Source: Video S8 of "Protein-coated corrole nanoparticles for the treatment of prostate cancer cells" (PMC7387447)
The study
The authors make nanoparticles with a core of a lipophilic gallium corrole, called (2)Ga, coated with human serum albumin (HSA). They add them to cultured human prostate cancer cells (DU-145) and study how the particles interact with the cells and what the cells do.

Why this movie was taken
It follows the protein coat rather than the corrole. The HSA is covalently labelled with FITC (green), so green shows where the labelled albumin is; the corrole's own red fluorescence is in a companion movie and is not shown here. From its place in the file order, this is the repeat done in serum-free medium, to rule out exchange of labelled albumin with unlabelled albumin from serum. The particle dose in the matching experiment was 20 µM. Live imaging, single panel, clock printed at upper left, about 1 min between frames, 0 to 29 min. There is no scale bar; the exact microscope and objective for this file are uncertain.

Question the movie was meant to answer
Where is the labelled albumin relative to the cells over time, and does it enter them, and if so when?

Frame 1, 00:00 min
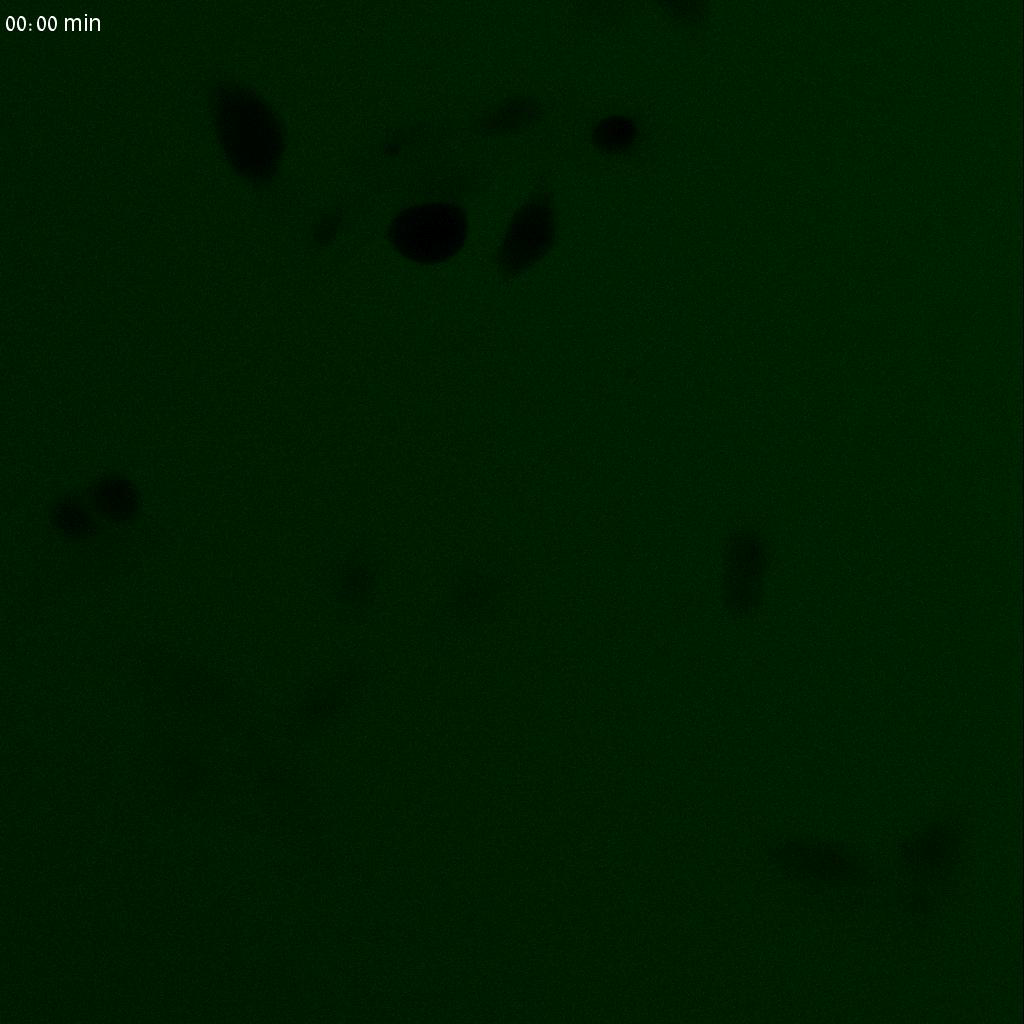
DU-145 prostate cancer cells sit in serum-free medium containing nanoparticles with a gallium corrole core and a coat of FITC-labelled human serum albumin. The signal reports labelled albumin only, whether it is on particles or shed from them, and the corrole is not seen here. An intact plasma membrane blocks a protein this large, so albumin normally enters cells by endocytosis, which would show as bright spots inside them. A leaky membrane would instead let the signal fill the cell evenly. The experiment asks whether the coat enters with its cargo or stays outside, with no serum albumin present to replace it.

At time zero the cells exclude the albumin. They appear as dark silhouettes in an evenly labelled medium, with no bright rim to suggest coat build-up at the membrane and no internal spots. The darkest, sharp-edged cells are probably rounded and tall enough to fill the optical section. The fainter shadows are probably flatter, spread cells mostly outside it, so their partial signal is likely medium above or below them rather than uptake. Two small round profiles touch, perhaps recent daughters, but one frame cannot tell. FITC dims in acidic endosomes, so slight early uptake could be missed.

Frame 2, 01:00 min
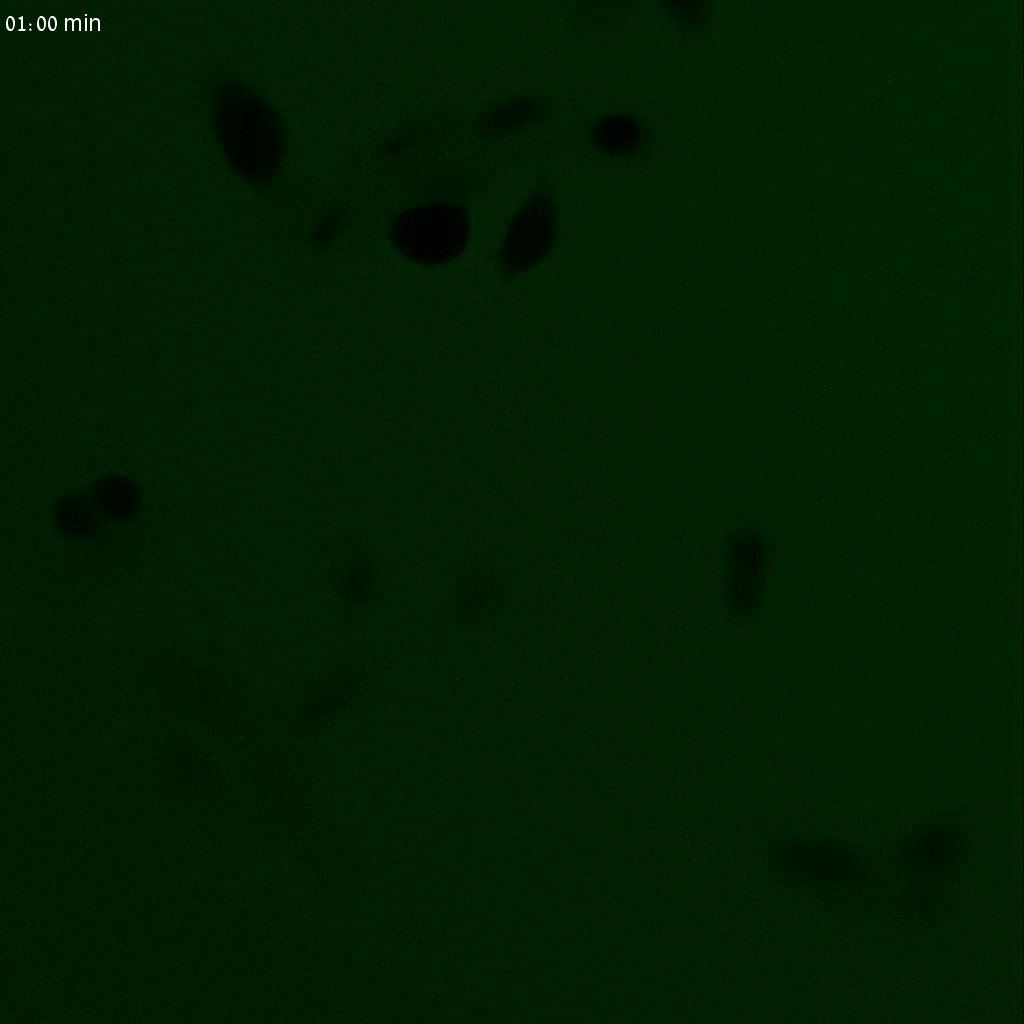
The cells still exclude the labelled albumin after one minute. The rounded cells and the spindle-shaped neighbour stay dark, with no bright spots inside and no bright rim. A membrane breach would begin to fill a whole silhouette, and none has filled, so the membranes of the dark cells appear to be holding. Any endocytosis has not gathered enough FITC-albumin to show; in other cells, the first endocytic vesicles form within minutes but are small, and here their signal could be lost against the medium.

The medium is slightly brighter, and several partly shaded cells become darker relative to it by about a sixth to a quarter, while the tallest cell was already black. This uneven change probably comes from the optical section sinking slightly toward the dish, with a little more albumin mixing into the field, rather than from a response by the cells. The touching round pair remains together without visible change, so whether they are daughters is still open.

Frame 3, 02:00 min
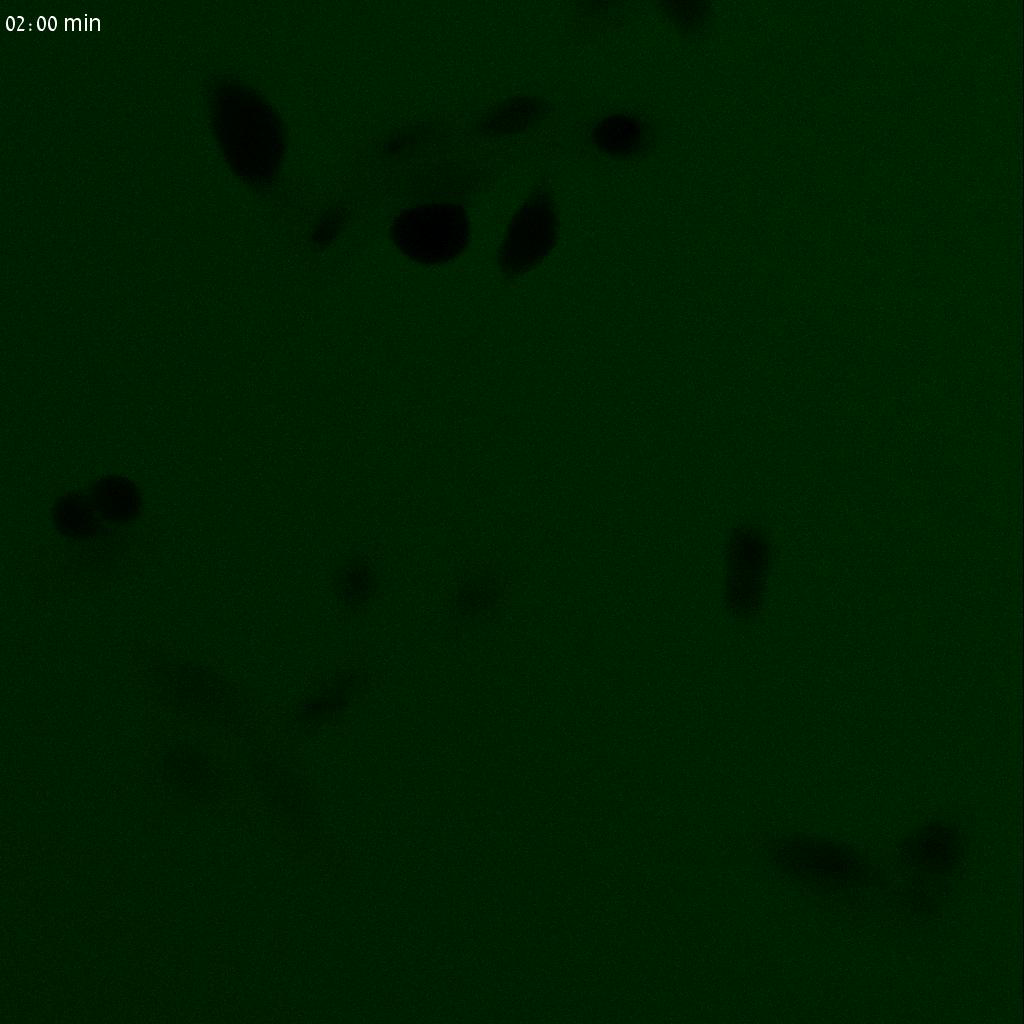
The cells still keep the labelled albumin out at two minutes, and the small change visible runs opposite to uptake. Several of the fainter cells look slightly darker and better defined, including the upright elongated profile standing alone, which the companion corrole movie of the same field shows to be two cells end to end, and the blurred group below it. Albumin entering them would have made them brighter. The tall, dark cells stay dark, with no internal spots or bright rim.

Because separate cells darken slightly together while barely moving, the optical section has probably drifted a little toward the dish, so that it now cuts more of the low, spread cells. This supports the earlier reading that their partial signal came from medium above or below them. Cells becoming taller could look similar, but the tall cells do not clearly change shape. The touching round pair also stays together, its fainter member now more distinct, which fits the same focus shift and says nothing new about division.

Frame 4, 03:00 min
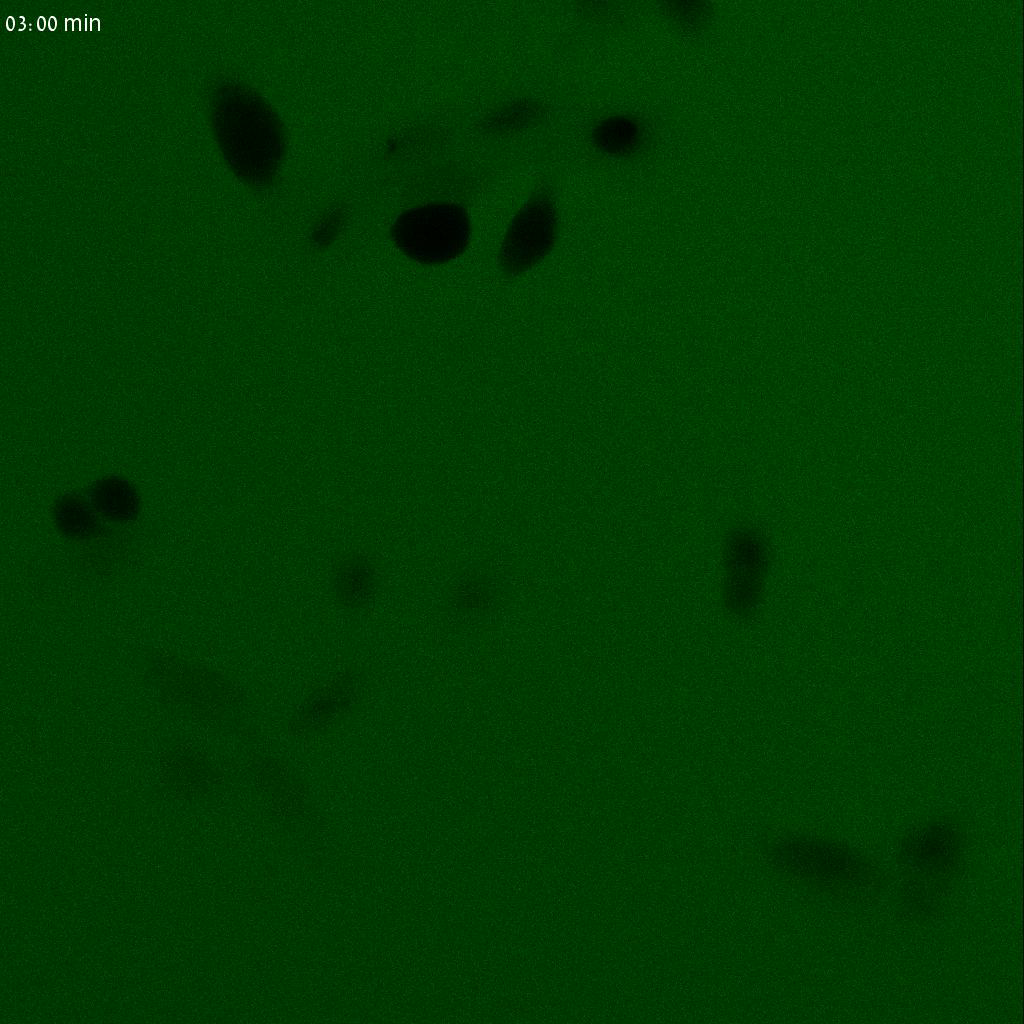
The cells still exclude the labelled albumin at three minutes. The signal from the medium almost doubles within a minute, equally over the whole field, but this is probably a change in detector gain and not an event in the dish. The grain of the image at any given brightness also grows about twofold, as amplification would cause and extra albumin would not, and the corrole signal in the companion movie makes no such jump. The brighter medium is therefore not evidence that more particles arrived, that albumin left the particles, or that the membranes now face a larger load.

The tallest cell in the upper group stays almost black, at about 6% of the medium, with no internal spots or bright rim. The fainter cells pale slightly relative to the medium, but flat cells across the field do so together, as expected if the optical section has moved back up and catches more medium above them. None fills from one side or goes on to match the medium. The cells keep their shapes, and the round pair stays together.

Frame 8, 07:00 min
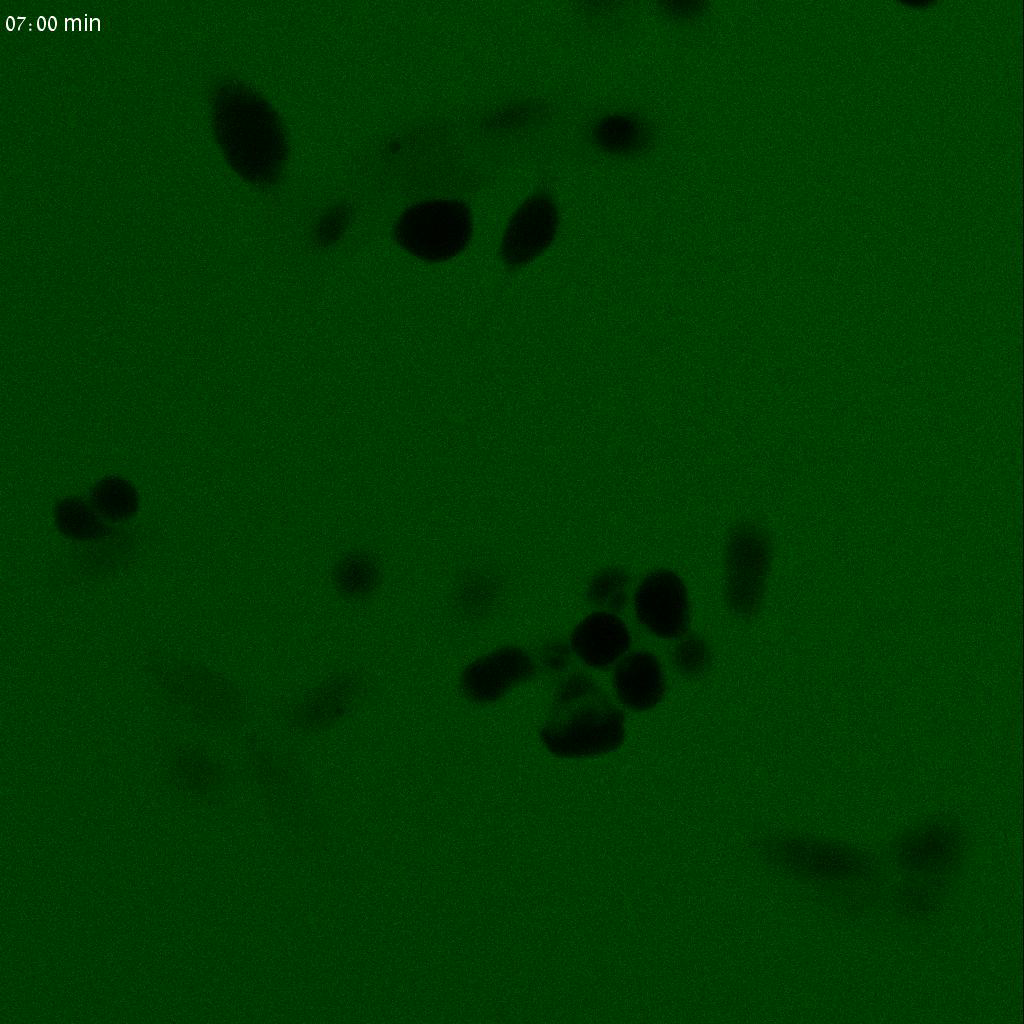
A loose clump of rounded cells drifts into the field and comes to lie among the attached ones, and these cells exclude the labelled albumin too. A dark pair appears beside the upright two-cell profile at five minutes; by six minutes a larger cluster lies there, which then barely moves. The pair is probably its leading part, because the companion corrole movie already shows five clump members in the same minute. This is far too fast for crawling or division, so the medium probably carried in detached cells. They arrive with bright corrole in their cytoplasm, so they take cargo while keeping out labelled coat. Whether the nanoparticles loosened them cannot be told here.

The darkest newcomers keep their membranes closed to albumin, although this does not prove they are healthy. Albumin fills the gaps between them without a bright rim. The cluster's mottled, partly shaded members are probably cut near their edges, but partial leakage is possible; they do not clearly fill over the next minute.

The resident cells hold their positions. They pale together at four to five minutes and darken again by seven, so the optical section has swung up and back. They show no internal spots, so uptake is still not visible at seven minutes.

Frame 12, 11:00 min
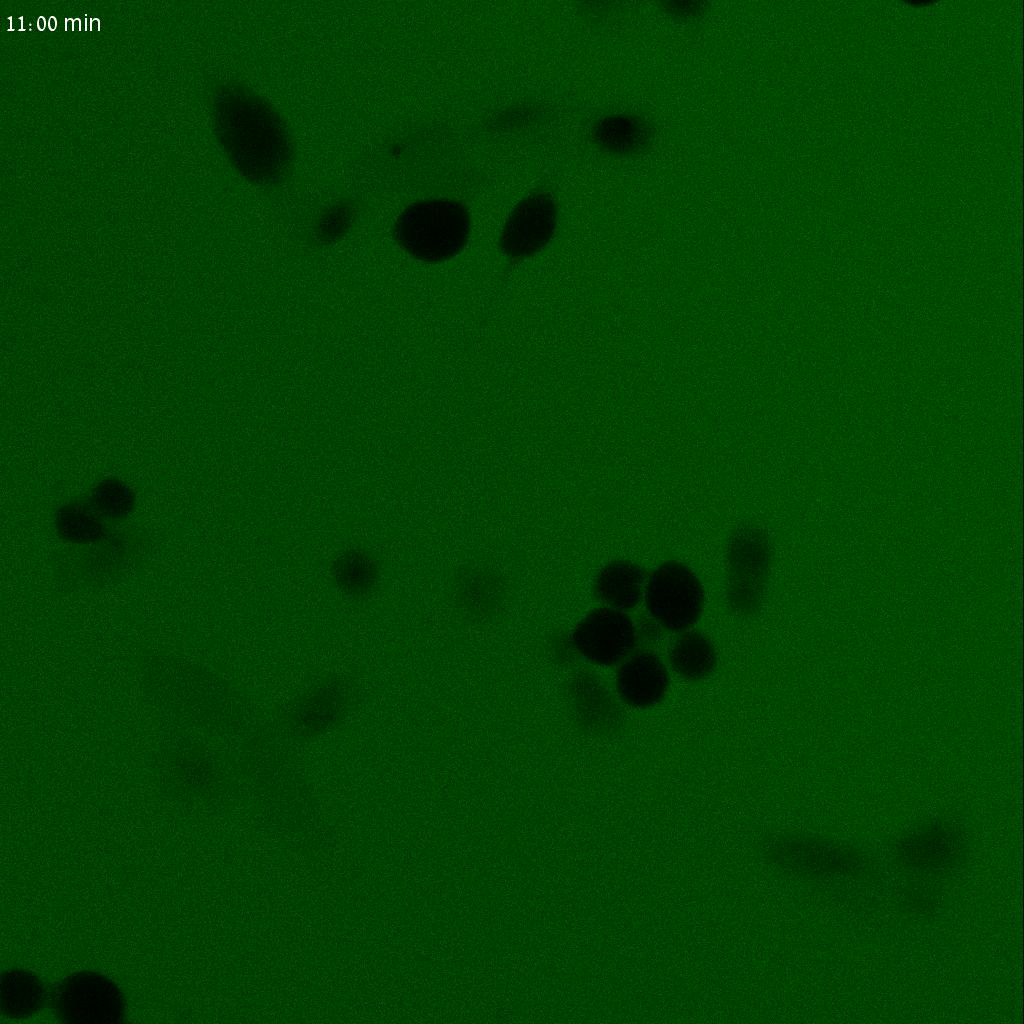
The floating clump proves only loosely held together. The two-lobed cell at its edge fades by eight minutes and is gone by nine, and the large shaded cell beside it is then reduced to a faint shadow. Both most likely moved out of the optical section: in the companion movie their corrole signal fades over the same minutes, whereas a cell that had merely filled with albumin should remain visible by its corrole. Another dark, rounded pair comes in at the field's edge between nine and eleven minutes, so detached cells are still being carried about.

The remaining members exclude albumin. Two that looked mottled or pale become darker and fuller by eleven minutes, which argues against leakage in them. The attached, flatter cells darken until nine minutes and then pale together. The optical section therefore probably sinks and then rises, which explains the paling better than uptake. At its lowest the upright profile is seen to be two touching cells. No cell shows internal spots or a bright rim.

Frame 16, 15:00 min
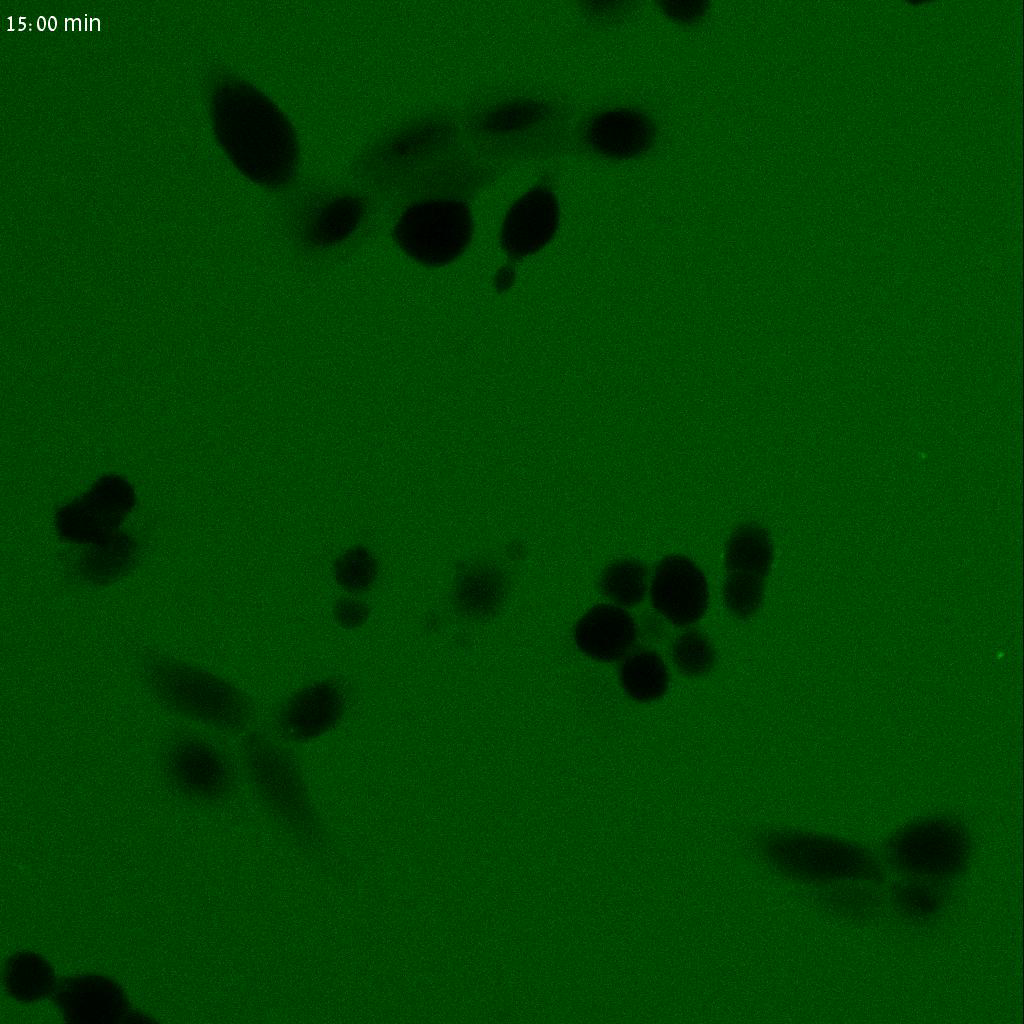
The cells still exclude the albumin at fifteen minutes, and the attached cells now look darker than at any earlier point. Flat cells across the field darken and widen together from thirteen minutes on, while the shadow beside the floating clump fades away. Opposite changes in low and high cells fit an optical section sinking toward the dish, and they argue against albumin filling the attached cells.

The spindle cell meanwhile pulls in its process. At eleven and twelve minutes the process is a long thin thread; by fourteen it has broken up into beads, and at fifteen only one rounded body remains, close to the cell. Beading followed by shortening suggests loss of cytoskeletal support and of adhesion at the tip. Small rounded bodies also appear below an isolated round cell and around a faint neighbour. They exclude albumin, so they are membrane-bound: probably blebs, or lobes of the cell edge, which the sinking section may simply have revealed.

Tiny bright specks appear too, some in open medium and a few at cell edges, probably albumin-rich aggregates. Those at the edges could be surface-bound, but none is clearly inside a cell.

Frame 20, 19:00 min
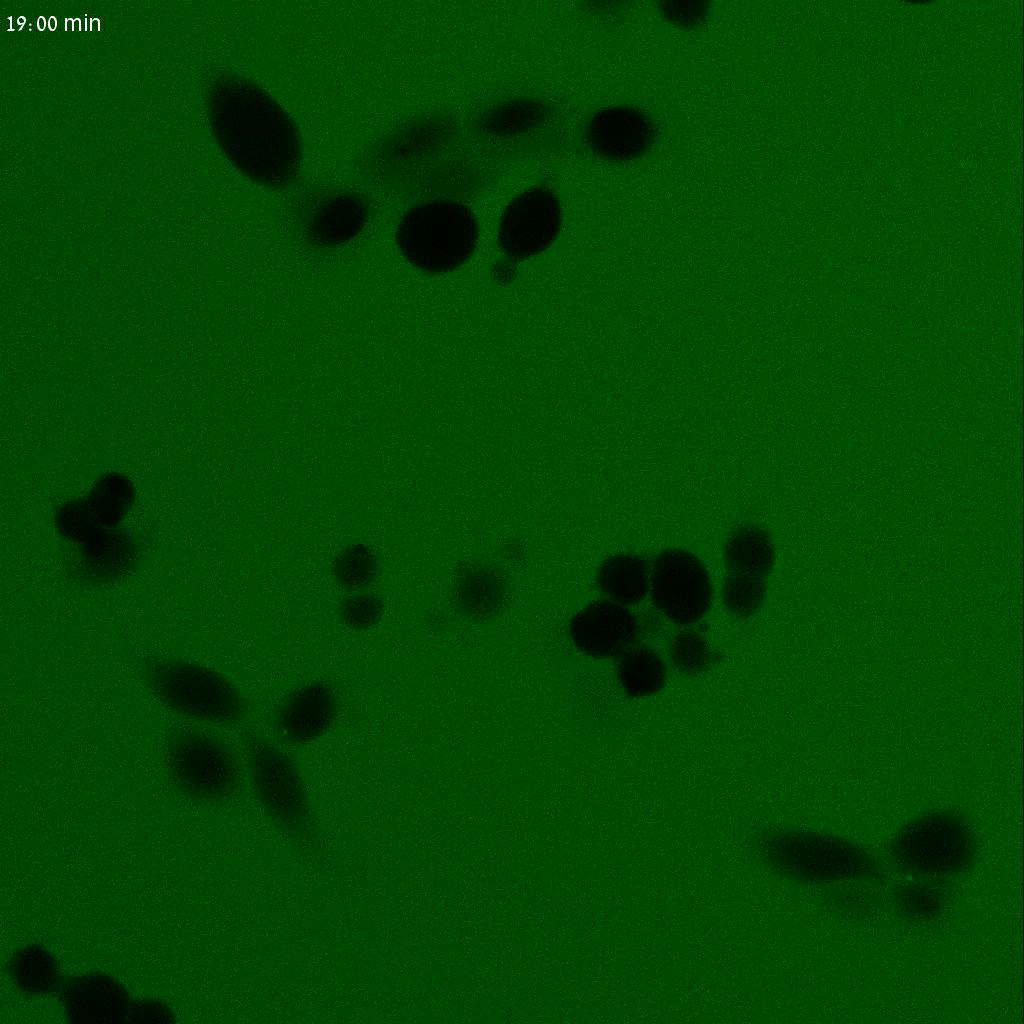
The cells are changing shape while still excluding the albumin, which points to rounding and surface remodelling rather than bulk uptake. The tallest cell in the upper group loses its flattened edge by about seventeen minutes and its corner by nineteen, and its section becomes larger and rounder. Its spindle-shaped neighbour also grows broader, and the body left from its process draws in against it. Loosening adhesions with continued cortical tension could round these cells, and water entry could add the enlargement; this movie does not separate the two. Small buds now surround one clump member, strengthening the case for real blebbing, although its cause is unknown.

The isolated round cell pales at seventeen minutes and darkens again by nineteen, but the flat cells around it do the same, so the optical section rose and sank once more and no leakage need be supposed. The spindle's rounded body also pales at seventeen; it is shifting toward the cell, so movement out of the section is enough to explain it. One speck stays at a cell's edge as that cell shifts, suggesting surface attachment; no clear internal spots appear.

